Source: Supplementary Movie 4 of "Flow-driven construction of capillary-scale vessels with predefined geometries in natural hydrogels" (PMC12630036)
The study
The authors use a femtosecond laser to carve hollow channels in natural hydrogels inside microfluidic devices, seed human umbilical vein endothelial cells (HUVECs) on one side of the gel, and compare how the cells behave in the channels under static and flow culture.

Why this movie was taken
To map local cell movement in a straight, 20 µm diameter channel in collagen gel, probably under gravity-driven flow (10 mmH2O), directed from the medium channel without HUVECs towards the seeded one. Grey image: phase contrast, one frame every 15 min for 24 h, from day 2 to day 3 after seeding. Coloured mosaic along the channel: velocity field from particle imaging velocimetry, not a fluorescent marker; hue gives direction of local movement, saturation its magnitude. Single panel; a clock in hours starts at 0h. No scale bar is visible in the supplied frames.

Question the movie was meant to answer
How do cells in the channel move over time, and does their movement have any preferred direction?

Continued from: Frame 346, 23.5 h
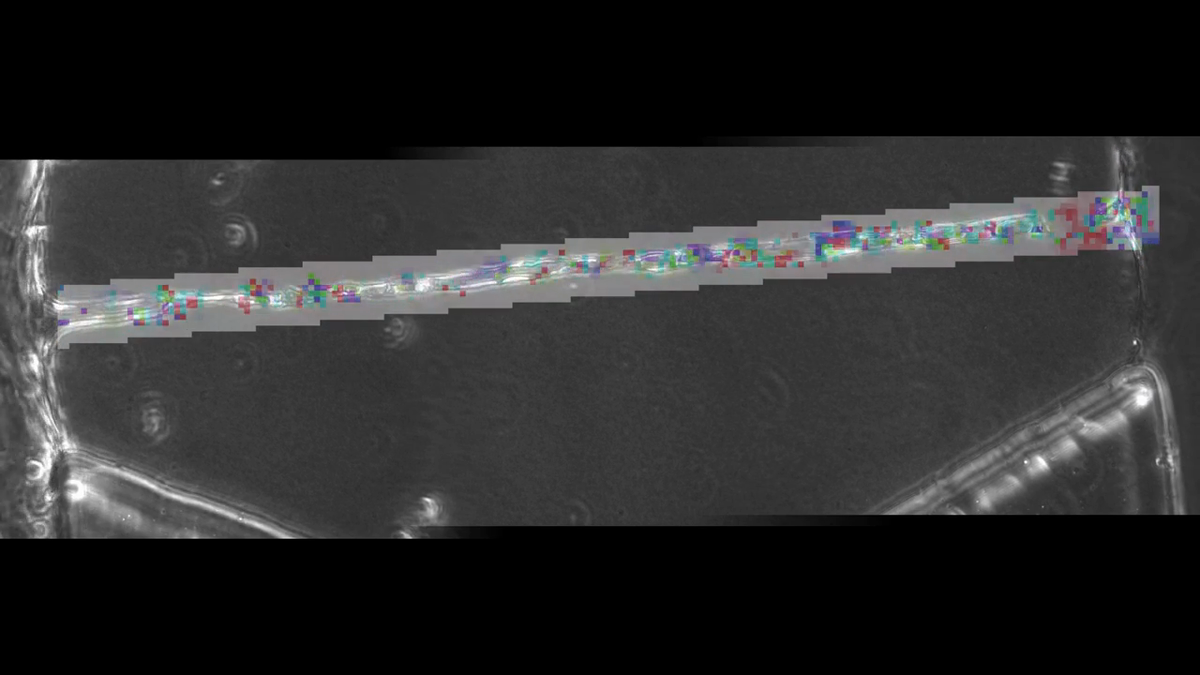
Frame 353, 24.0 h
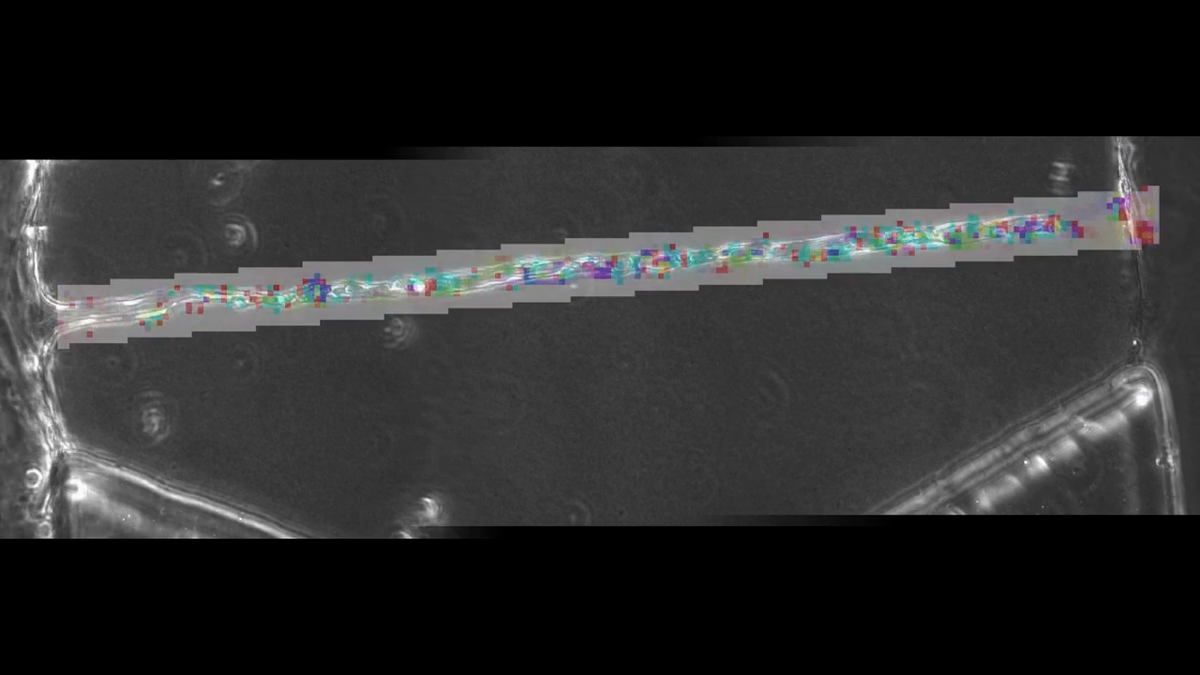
The leading endothelial cell completes its passage: by 23.7 h its body lies flat along the outer gel face with no visible tail in the tunnel. By 24.0 h its bright outline has shifted along the face, away from the exit on one side. Integrin grip on this open collagen surface probably lets it turn and crawl along it. The strong signal in the gap fades once the rear has cleared, as expected of a brief rebound of collagen after release.

The followers stay separated but keep invading: their end gains about a third of a strand width, so losing the leader does not halt them. Probably the new front cell takes over the leader's role.

About two thirds of the strong patches along the strand point toward the exit at 24.0 h. Such agreement comes and goes, but the lean has been in this direction nearly all day, and cell outlines have travelled with it, slowly near the mouth and faster toward the front. Near the mouth, vectors thin out between bright wall edges. The whole chain has thus moved toward the cell-free side. This movie alone cannot separate upstream sensing from attraction to free space.

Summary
Endothelial cells invade the collagen tunnel as a chain behind one leading cell, probably using integrin grip and actomyosin force while the walls confine them to one axis. At 0.0 h the strand reaches about 65% of the way across. Its front advances unevenly, about 15–17 µm/h on average if the tunnel is 20 µm wide, passing 80% by 7.9 h and about 95% by 13.0 h. The followers move the same way, from 3–4 µm/h near the mouth to about 10 µm/h behind the leader. This gradient stretches the chain. Links thin and gaps open at about 6.4–7.4 h, 20.0–21.8 h and from 23.3 h; the first two close again. A thin process touches the exit at 13.6 h, and until about 18 h the leader stays there and draws the gel edge inward. It flares at the rim by 19.0 h, spreads arms along the outer face from 21.0–21.5 h and leaves the tunnel by 23.7 h. Near the mouth, the strand narrows to half its width at 8–10 h, refills by about 14 h, and cells then move in along walls with bright edges, consistent with an early lining; no lumen is confirmed.

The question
Movement is intermittent and locally mixed, but it has a preferred direction: toward the cell-free exit. About 64% of strong vectors have a component that way, against 36% toward the seeded side, and this lean holds in nearly every time step; it is strongest around 3.1 h. It is easy to miss in single patches, as at 0.0 or 13.0 h, yet cell outlines followed through time move steadily toward the exit along the whole strand, fastest around 13–17 h. Cells that start in the rear third travel about 100 µm in the day, and those just behind the front nearly twice as far, if the tunnel is 20 µm wide. This is upstream if flow is as inferred. In another channel of the same study, probably the static one, the front also nears the exit, but the cells by the mouth barely move and the chain falls into separate pieces. Front advance therefore need not require flow; whether flow keeps the followers streaming and connected needs labelled, repeated channels.

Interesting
1. The front outpaces the followers, and the chain breaks and heals more than once. After each of the first two breaks the follower's end rounds, slips back and re-extends; after the last it keeps advancing. Cohesion may be limited by how fast cells enter behind. Confidence is high for the gaps and the speed gradient, moderate for the cause. Live VE-cadherin and nuclear labels would test this.

2. The leader pulls the exit rim inward by at least a third of a tunnel width, and the edge relaxes as the cell spreads along the face. Pulling a soft free edge may be why it pauses for hours. Confidence is high for the deformation, moderate for the link to the pause. Stiffer or flared exits and a myosin inhibitor would help.

3. A weak signal ahead of the leader points mostly back toward the cells and sometimes flips, as when collagen is pulled and released; matrix pulled toward the sprout is known from other endothelial sprouts (PMC6946139). Confidence is moderate near the exit, where the gel edge moves too, and low earlier, when drift or edge effects can contribute. Beads in the gel would separate them.

